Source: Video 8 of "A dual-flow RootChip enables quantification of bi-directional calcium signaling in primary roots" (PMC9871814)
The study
The authors built a microfluidic chip (bi-directional dual-flow RootChip) in which a living Arabidopsis thaliana primary root grows in a channel and solutions can be delivered from the shoot-side end (inlets A and B) or the root tip end (inlets C and D), with the same or different solutions on the two sides. They use it to film calcium during salt (NaCl) or drought-like (polyethylene glycol, PEG) osmotic stress.

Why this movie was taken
It is the one-sided PEG treatment from the tip end. A 9-day-old G-CaMP3 root gets 20% PEG through inlet D (top) and control medium (half-strength MS/MES) through inlet C (base), at 20 µl/min. Green is the cytosolic calcium sensor G-CaMP3 (brighter when calcium rises). Single panel, epifluorescence, 5x lens. The printed clock runs from 0 to about 181 s; 95 frames, so about 1.9 s apart. The exact moment PEG reaches the root is not marked. The printed scale bar is 200 µm (the caption says 290 µm).

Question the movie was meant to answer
Does calcium in the root change when PEG is applied to one side from the tip end, and if so when, where, and does the change move?

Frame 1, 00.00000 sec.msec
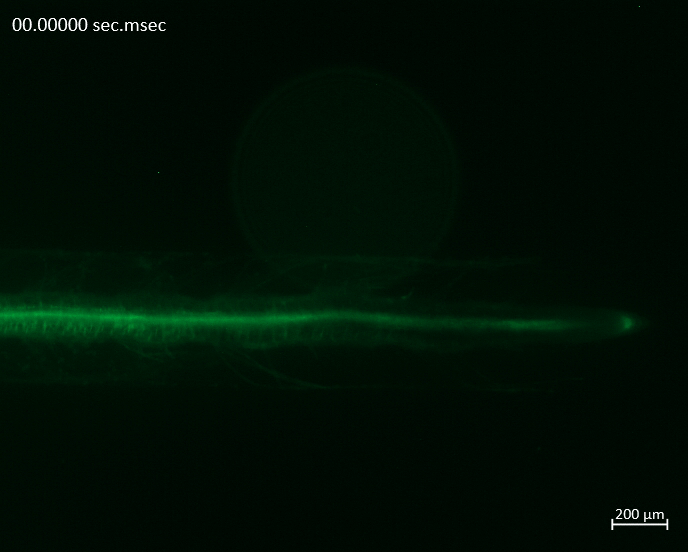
This is the end of an Arabidopsis primary root, about 2.4 mm of it by the printed scale, with the cap at the tip, then meristem and elongation zone, then mature tissue where epidermal cells carry root hairs that reach toward the channel walls. Epidermis and cortex surround a central stele, whose xylem and phloem connect root and shoot. Root cells normally keep cytosolic calcium near 100 nM by pumping it into the vacuole, ER and wall, so brief channel opening can act as a signal. G-CaMP3 reports that calcium, but its brightness also depends on how much sensor each cell holds and how much tissue is in the light path.

PEG lowers the water potential outside the root, drawing water out and reducing turgor. In other work, such hyperosmotic stress opens calcium channels, OSCA1 among the candidates, within seconds. Here only the flank facing the PEG stream should meet PEG, so the test is whether a response stays there or spreads.

The root now looks like a resting baseline: the stele is brightest, a small patch glows in the cap, the young tissue between is dim, and neither flank shows a distinct flare. The slightly stronger outer signal on the control-facing side of the mature zone precedes any visible response and probably reflects sensor level or focus. One frame cannot show whether PEG has arrived.

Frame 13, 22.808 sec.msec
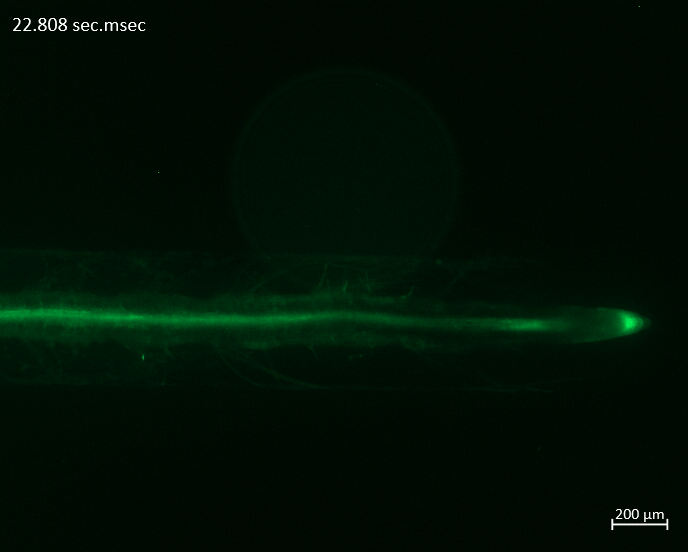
The root tip has begun a calcium response, and it starts in the cap. G-CaMP3 rises there from about 8 s and is now more than three times its starting level. The outer layers beside the meristem, probably lateral root cap and young epidermis, follow on both flanks, and their signal extends shootward at about 10 µm/s. The tip would meet inflow from this end first, so PEG arrival is the likely trigger, with water loss and membrane tension changes probably opening channels that admit calcium.

The response is not confined to the PEG-facing flank; the control-facing flank is at least as bright and slightly earlier. Calcium may be relayed between cells, through plasmodesmata or wall signals, or PEG may reach both sides around the tip; advancing exposure could also mimic a travelling signal.

Between about 6 and 15 s the mature root shifts sideways by about 4 µm and the hairs sharpen, probably as flow in the channel changes. Outer mature cells brighten and dim within this window, so that pulse may be movement rather than calcium. The young stele also steps up by about half and does not fall back, so some of its rise may be calcium. In other work even control solution can raise root calcium slightly through touch or osmotic disturbance (PMC7503278), so flow may add to the trigger.

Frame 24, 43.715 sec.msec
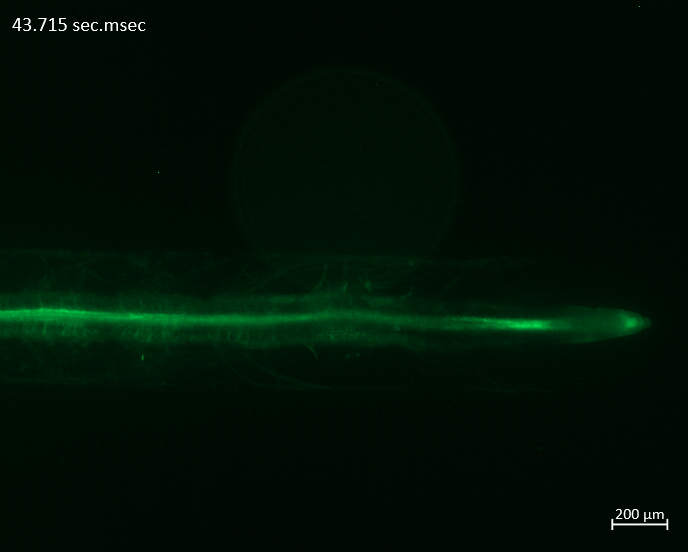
The calcium response is moving away from the cap and into the young vascular tissue. G-CaMP3 in the cap stays high until about 30 s, then falls clearly by 44 s, as expected if channels close or desensitise while Ca²⁺-ATPases and Ca²⁺/H⁺ exchangers clear calcium. Meanwhile the young stele, roughly 350–600 µm behind the tip, brightens steadily from about 25 s, and its bright strands lengthen shootward at about 10 µm/s. The meristem flanks have stopped rising, but the tissue between them keeps filling in, so the signal there also passes inward.

Stele cells are buried beneath epidermis, cortex and endodermis, so they probably respond to an inward relay or to the pressure change as outer cells lose water, rather than to PEG itself. Their already strong sensor signal may exaggerate the rise.

Outer cells of the mature zone respond too, and the flank facing control medium leads: its cell outlines and transverse bars appear one after another from about 32–36 s, while the PEG-facing flank is only starting at 42–44 s. Root hairs keep the same sharpness, so a real calcium rise is likely. This order is the reverse of what PEG contact on one flank alone predicts. No continuous front links these cells to the tip, so separate local exposure remains possible.

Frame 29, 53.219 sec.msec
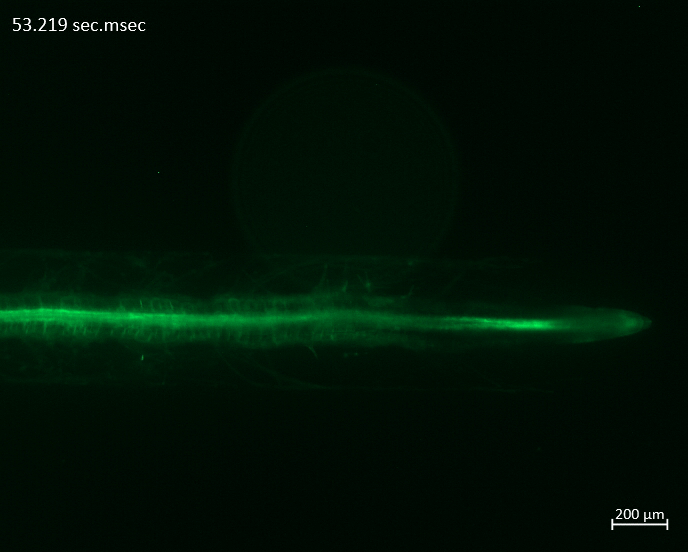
The calcium response is now building in the mature zone while the cap recovers. The control-facing flank, which rose first, is near its maximum, and the PEG-facing flank catches up: one bright transverse bar is followed from about 47 s by a row of similar bars, and more cell outlines appear nearer the tip by 51–53 s. Mature cells hold a large vacuole, so G-CaMP3 is confined to a thin cytosolic layer, and the bars probably mark cytoplasm at cell ends or side walls. Their stepwise appearance in neighbouring cells, with no change in hair sharpness, supports a real calcium rise. The order does not show a single tip-to-shoot wave, and neither relay nor local PEG contact is excluded.

The cap signal keeps falling, consistent with calcium removal outpacing entry. The young stele still brightens slightly and its strands extend further shootward, so its rise lasts while the cap's ends. The mature stele brightens quickly too, by roughly 10–20% in these 9 s, starting only some 5–10 s after the outer cells on the control-facing flank. It gains more than the outer tissue beside it, so light from overlying cells can explain only part of this, and the vasculature probably joins in almost at once.

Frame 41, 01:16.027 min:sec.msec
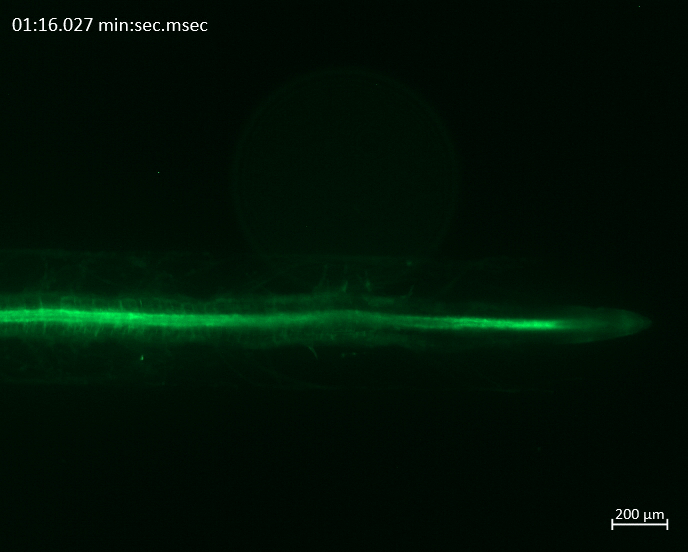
The outer calcium response in the mature zone is fading unevenly while the stele holds and slowly strengthens. On the control-facing flank the transverse bars soften from about 55 s, in keeping with their earlier start, probably because pumps and exchangers are now clearing calcium there. On the PEG-facing flank the bars peak near 57 s; they fade in the tipward part of the mature zone, but farther shootward they are still distinct now. The mature stele, which made most of its climb before about 57 s, gains only about 10–20% more, and its parallel strands stand out. Since it does not fall with the tissue over it, my earlier concern about overlying light is weakened.

The young stele also strengthens slightly, and its strands reach further shootward, to about 750 µm behind the tip, advancing at about 7 µm/s, while the cap keeps falling toward its starting level. As at the tip, outer tissue leads and vasculature follows, as expected if water loss or a calcium relay passes inward across the cortex and endodermis. The stele between the young and mature regions remains dimmer, so the frames still do not show one continuous wave from the tip. The stele's rise is also longer than the cap's, possibly reflecting sustained water loss.

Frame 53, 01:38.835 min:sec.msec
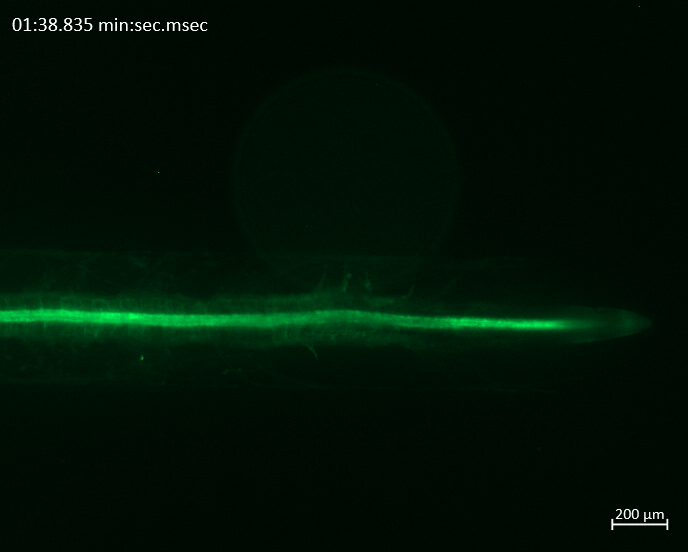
The calcium response is closing toward a single vascular band, because the dim stretch between the mature and young stele is filling in. G-CaMP3 rises there gradually, clearly by about 87 s, and the stele looks nearly continuous by 99 s, although the stretch about 0.9–1.4 mm behind the tip is still visibly dimmer than its neighbours. The rise spreads tipward from the mature stele while the young strands advance shootward by another 150–200 µm, so the gap is closing from both sides. This argues against a single tip-to-shoot wave, although slow local rises with different delays would look the same. Nearby root hairs stay about as sharp, making a focus shift an unlikely main cause.

Outer mature cells soften further and the cap stays low, so the signal is increasingly confined to the vasculature. Calcium entry or release there probably still exceeds removal as water is drawn outward through the cortex and endodermis. Shrinking stele cells could also concentrate G-CaMP3, which would add brightness without more calcium; with no reference signal, the frames cannot separate the two.

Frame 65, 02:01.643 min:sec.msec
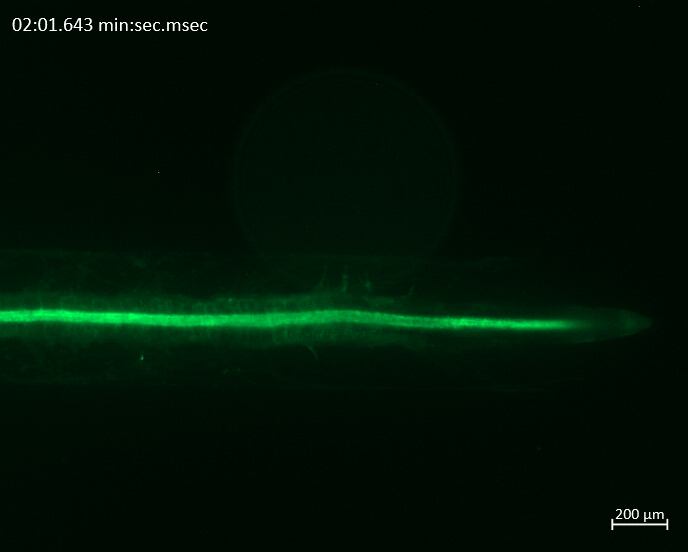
The vascular calcium response is still strengthening, most of all in the stretch that is filling in last. G-CaMP3 rises there by a quarter or so, steeply around 1.2–1.5 mm behind the tip at 105–120 s, until the band is brighter and more even and its separate strands less distinct. The mature stele gains about 10%. The young stele has stopped rising, and its tipward end, about 350–450 µm behind the tip, has begun to dim slightly. No new front leaves the tip. Calcium entry or release probably still outpaces removal in the mature and intervening stele, although sensor concentration by cell shrinkage remains possible.

The cap stays low, with no second response there despite probable continuing PEG exposure, which fits desensitised channels or adjustment to the lower water potential.

On the PEG-facing flank, the outlines and transverse bars of outer cells about 1.2–1.6 mm behind the tip become distinct again from about 108 s. Root hairs close by and the bars farther shootward stay as they were, so a general focus change does not explain it, and a local second calcium rise is likely. It occurs beside the stretch of stele that is rising most steeply at this time.

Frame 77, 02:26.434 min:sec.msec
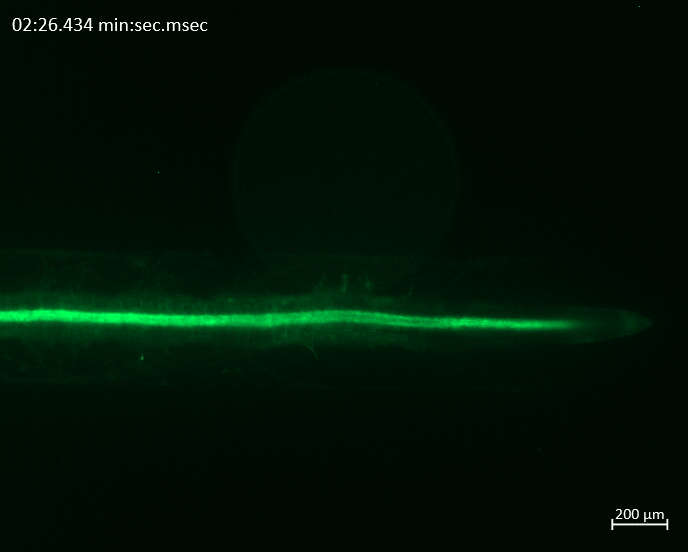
The vascular calcium response is close to its plateau along most of the root, while its tipward end starts to recover and the outer mature cells settle again. G-CaMP3 in the transverse bars and cell outlines on the PEG-facing flank fades gradually, most clearly after about 129 s, and the opposite flank softens too. This is what a brief second calcium rise now being cleared would look like.

The mature stele stays very bright, with a small further rise at its shootward end, and the stretch between the mature and young regions still gains slowly, so calcium entry and removal may be nearly balanced there. From about 135 s, this stretch again resolves into two parallel strands, probably living vascular or pericycle files beside the xylem. Its brightness does not fall as the outer cells fade, so its rise belongs to the stele itself.

The youngest stele behaves differently: about 330–370 µm behind the tip, beside the meristem, its signal drops by some 15% over this interval, whereas 500 µm or more behind the tip it hardly changes. Removal of calcium probably now exceeds entry in these least mature vascular cells. The cap stays low and no new front leaves the tip.

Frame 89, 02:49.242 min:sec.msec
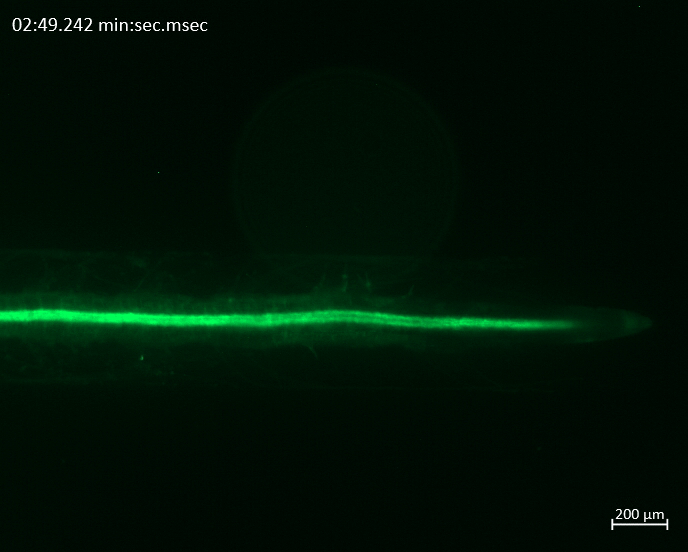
The root holds a sustained vascular calcium response along most of its length, but the youngest stele is recovering. G-CaMP3 stays very bright along the mature stele, parts of which approach the camera's limit, so a small further rise there could be hidden; the last stretch to fill in still gains roughly 5–10%. Calcium entry or release and removal in this older vasculature therefore appear roughly balanced, more than two minutes after the cap first responded. Lasting water loss could maintain this, as could sensor concentrated in shrunken cells.

The tipward end of the young stele, by contrast, dims by about 20% about 330–370 µm behind the tip, and the bright band draws back shootward. The tip itself does not move or change outline, so this is probably calcium clearance in the least mature vascular cells rather than growth or a focus change.

The outer mature cells change little. In the cap, a small patch looks slightly more distinct, but its own signal does not rise; the meristem tissue behind it dims, which raises the contrast. There is no second cap response, and no new signal spreads along the meristem flanks.

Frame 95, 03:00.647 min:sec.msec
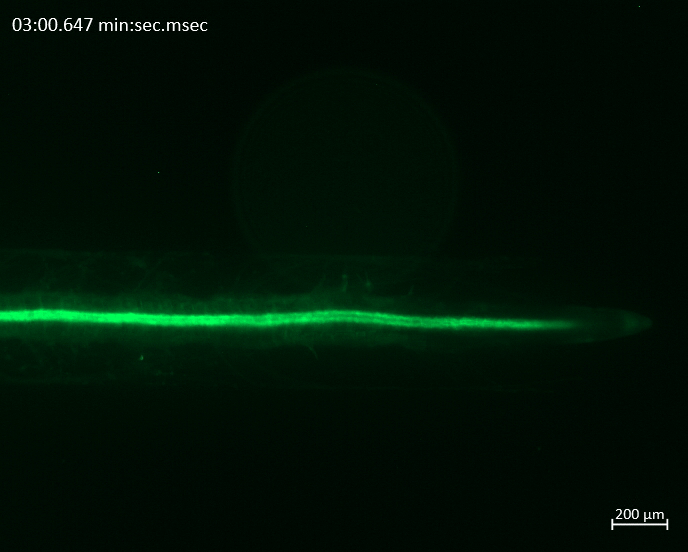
The root ends the movie still holding a strong calcium response in the mature stele, while the youngest stele goes on recovering. G-CaMP3 stays high along the mature and intervening vasculature, but about 330–370 µm behind the tip it loses another tenth or so and now stands at 50–60% of its peak. The loss shades off shootward and is small beyond about 550 µm. Outer mature cells are at most slightly dimmer, and the cap stays low and below its starting level, with no second response.

Over the whole movie, calcium probably changes in two ways: a transient rise in the cap from about 8 s and later in outer mature cells, then a slower, longer rise in the stele, which begins to clear only at its tipward end. Both flanks respond despite one-sided delivery, with the control-facing flank of the mature zone leading by several seconds, and the dim stele between the young and mature zones fills in last. This favours several local starts with inward spread over one wave from the tip. Whether PEG stayed on its own side, and how much cell shrinkage adds to the lasting stele signal, cannot be settled without a flow marker and a calcium-insensitive reference.

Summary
Root cells keep cytosolic calcium low, so opening channels can turn a physical stress into a signal. PEG draws water out of the root, and the resulting turgor and membrane changes probably open such channels. G-CaMP3 rises first in the cap, from about 8 s to a peak near 25 s, and spreads along both meristem flanks at about 10 µm/s. The cap falls clearly by 44 s, as pumps and exchangers probably clear its calcium. The young stele brightens from about 25 s, and its strands extend shootward at 10 slowing to about 6 µm/s. Outer mature cells respond from about 32–36 s on the control-facing flank and 42–44 s on the PEG-facing flank; the mature stele follows within about 10 s, and the outer cells then fade unevenly. The dim stele between young and mature regions fills in from about 85 s, mostly by 120 s. Mature and intervening stele stay high to 181 s, while the youngest stele begins to recover after about 110 s. The pattern is a brief response in cap and outer cells and a slower, lasting one in the vasculature, probably driven by water loss or a calcium relay passing inward. Shrinkage concentrating the sensor could add to the lasting part. Roots given control medium in the same study stay nearly constant over the same time, so bleaching or lamp changes do not explain this pattern.

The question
The movie answers this partly. G-CaMP3 does change, most likely reporting calcium: cap first (8–25 s), then young stele (from 25 s), outer mature cells (32–57 s) with the mature stele close behind (from about 42 s), and the intervening stele last (85–120 s). The 44, 99 and 146 s frames show the bright region shifting from cap to vasculature. Signal spreads along the meristem flanks and extends within the stele, but no continuous front runs from tip to mature zone, so one travelling wave is not supported. Both flanks respond, and in the mature zone the control-facing one leads by several seconds, which PEG contact on one side alone would not predict. A local second rise about 1.2–1.6 mm behind the tip at 108–129 s is seen mainly on the PEG-facing flank. Without a PEG arrival time or flow marker, true latency, one-sided exposure and cell-to-cell relay cannot be established.

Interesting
1. The cap patch ends about 40% dimmer than at 0 s. Cap cells may clear calcium below its starting level, or their cytosol may acidify, which dims G-CaMP3. Bleaching is unlikely, because the tip under control medium in the same study keeps nearly constant signal over three minutes, and the cap neither moves nor changes outline. The dimming is sure, its cause is not. A ratiometric calcium sensor and a pH sensor would separate these.

2. The vascular signal recovers first at its youngest end. About 330–370 µm behind the tip it drops to 50–60% of its peak by 181 s, while older stele holds. The least mature vascular cells may pump calcium out faster, or regain water sooner. The recovery is clear, and a root given PEG on both sides in the same study shows it too; the reason is a guess. Comparing it with a vascular differentiation marker and a reference protein driven by the same promoter would test this.

3. The intervening stele fills in last, from both sides, and the same order appears in the root given PEG on both sides. Two regional responses may meet, or local delays may differ. Confidence in the order is fairly high, in the mechanism low. Confocal imaging with dyed PEG, or blocking plasmodesmata, could distinguish spread from local exposure.

